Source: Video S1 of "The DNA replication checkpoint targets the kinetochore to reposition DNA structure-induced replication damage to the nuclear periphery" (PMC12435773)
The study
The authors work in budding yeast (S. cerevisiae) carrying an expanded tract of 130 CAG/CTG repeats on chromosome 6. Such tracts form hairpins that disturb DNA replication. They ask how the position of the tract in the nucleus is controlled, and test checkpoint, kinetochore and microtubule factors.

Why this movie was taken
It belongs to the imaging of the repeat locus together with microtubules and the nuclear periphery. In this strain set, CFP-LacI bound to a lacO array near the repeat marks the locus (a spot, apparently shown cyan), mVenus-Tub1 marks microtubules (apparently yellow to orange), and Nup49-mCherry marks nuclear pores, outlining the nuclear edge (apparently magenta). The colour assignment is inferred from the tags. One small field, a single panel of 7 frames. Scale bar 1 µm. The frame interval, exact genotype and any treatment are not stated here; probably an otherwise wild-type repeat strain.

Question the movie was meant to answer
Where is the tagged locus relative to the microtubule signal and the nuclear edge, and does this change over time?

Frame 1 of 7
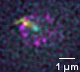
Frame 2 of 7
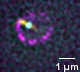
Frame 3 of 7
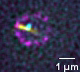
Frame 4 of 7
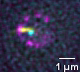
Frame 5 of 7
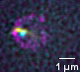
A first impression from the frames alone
The bright part of the microtubule filament ends at about the level of the repeat locus each time, with only a thin tail beyond. Seen: Tub1 is bright from the envelope to about the level of the CFP focus in frames 2-5, then drops to a faint tail (frames 2, 3, 5) or nearly nothing (frame 4). In frame 1 the arm also fades by the locus. CFP bleed-through is unlikely to explain all of it, because in frames 4 and 5 the focus lies off the axis. Inference: the step may be where a bundle of short kinetochore microtubules ends, leaving one longer microtubule as the tail. The locus would then be at the level of the kinetochore cluster, which would explain its closeness to the filament without direct capture. Alternatively, the locus or its repair factors mark a site where microtubules end or stop.

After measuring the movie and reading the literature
Microtubule thins near a repeat locus in yeast
In one yeast nucleus the bright base of an internal microtubule fades to a weak tail roughly level with a tagged, repeat-bearing piece of DNA in four of the five frames claimed, but such fading is already a defining feature of these microtubules and the match could be coincidence.

The tests that would settle this finding cannot be run: there is one cell, no kinetochore or pole marker, no no-repeat control and no second movie.

The movie shows one budding yeast nucleus at 5 s intervals. A microtubule runs inward from the nuclear edge with a tagged DNA locus beside it. The first reader saw the bright part of the filament end level with the locus 'each time' in frames 1-5.

Seen: tubulin is bright near the pole and a weak tail runs past the locus. In red, the half-fall point lies within 180 nm of the locus in 4 of 5 claimed frames, and in frame 6. 'Each time' and 'ends' are too strong. Frame 1 misses by about 350-580 nm, the fall is graded, and at a 35% threshold only 2 of 5 frames (2-6) stay within 180 nm.

Do the two positions move together? In frames 2-6 r=0.88, permutation p=0.05, and 0.70-0.90 under other origins and thresholds. With frame 1 included, red gives 0.17. Within frames 2-4 the sign depends on the analysis. A fall unrelated to the locus gives a median r of 0.82 if frames 5 and 6 are foreshortened by a shared tilt; I assumed that tilt and did not measure it. Simulated chroma compression can also pull the steepest drop towards the spot, although without tilt it rarely reproduces the correlation. A real step at the locus would have scattered by 23-36 nm; the movie scatters by 85-105 nm.

Fading away from the pole is ordinary. The original report of damage-inducible microtubules (PMC6028458) and this paper (Fig S2 legend) both define them that way. The source's peripheral loci average 0.53-0.62 um from the pole with SDs near 0.3 um, so lying near the fall needs no special cause. The reader's idea of short kinetochore microtubules plus one longer filament fits published centromere distances of 480-630 nm, but is untested. The repeat is 50 kb from CEN6 (Fig 1B), so the locus need not mark the kinetochores.

That microtubules stop at the damaged locus is unlikely here: the tail passes it and it lies 149-235 nm off axis in frames 3-5. By eye, other cells in Fig S2A vary; one, in the bottom row, appears to have the locus at the filament end.

These frames are published in Figs 4C and S2B, without a line profile in what I read. What remains new is an alignment in 4 of 5 frames of one cell. Unclipped Tub1 profiles from many cells, aligned on Mtw1 and on the locus, with and without the repeat, would test it.

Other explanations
1. Display or compression sharpens the coincidence (about 20% as main cause). For: in a simulation of a smooth exponential filament plus cyan spot, JPEG with chroma subsampling moved the steepest red point from about 300-333 nm to 533-683 nm for spots at 400-600 nm (decay 533 nm). Real codec settings are unknown. Against: without tilt, compression reproduced r>=0.83 in only 1% (exponential) and 11% (fixed step) of trials; for an 800 nm spot it pulled the steepest point only partly, if at all, in most settings.
2. Shared tilt or focus change, and a shared axis origin, produce the correlation (a contributor, not given separate odds). For: a check tilt model; origin changes move r(f2-f5) from 0.90 to 0.19. Against: r(f2-f6) stays 0.70-0.90 for all origins.
3. Microtubules end at, or are capped by, the locus or its repair factors (about 7%). For: r(f2-f6) 0.70-0.90; a true step at the locus gave r 0.99 in simulation; bottom row of Fig S2A appears to have the locus at the filament end. Against: the tail passes the locus, f1 fails, off-axis in f3-f5, and offset SD of 85-105 nm exceeds the 23-36 nm a true step would give.
4. CFP bleed-through into the Tub1 image before merging (about 5%). Against: red shows no peak at the off-axis CFP focus in f3-f5.
Remaining few per cent: unlisted causes.

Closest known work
Nearest, opened by passages: PMC6028458, the original DIM paper. Same: monopolar filaments with 'rapidly decreasing fluorescence intensity as the distance to the MTOC increases', and Rad52 foci captured by and moving along them. Different: the decay is not aligned on the damaged DNA in the passages read. What would be left as new is only that alignment, seen in 4 of 5 frames of one cell.
PMC12435773 (source, opened): same cell and definition; does not place the decay at the locus in what I read.
PMC7000754 (opened by passages): large Rad52 droplets concentrate tubulin and project short aster-DIMs; predicts tubulin gain at the lesion, not loss beyond it.
PMC4086815 (opened by passages): cites SPB-centromere distance 480-630 nm in G1; length scale only.
PMC5830412, PMC2577889: abstract openings only, not opened; context.

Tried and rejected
My first version said the fall was nearly fixed over f2-f4 (under 50 nm change in red). Withdrawn as a general statement: unmixed Tub1 changes by 372 nm over the same frames (529, 898, 901), and r(f2-f4) has no stable sign. Sigmoid midpoint and steepest point were unstable (f2 sigmoid 789±163 red, 37±45 unmixed), so half-fall was used, then shown to depend on threshold. Frame 7 omitted: filament barely visible. Supplementary stills could not be measured: figure files not on disk. Positive control: half-fall recovers a simulated true step at the locus, r 0.99.

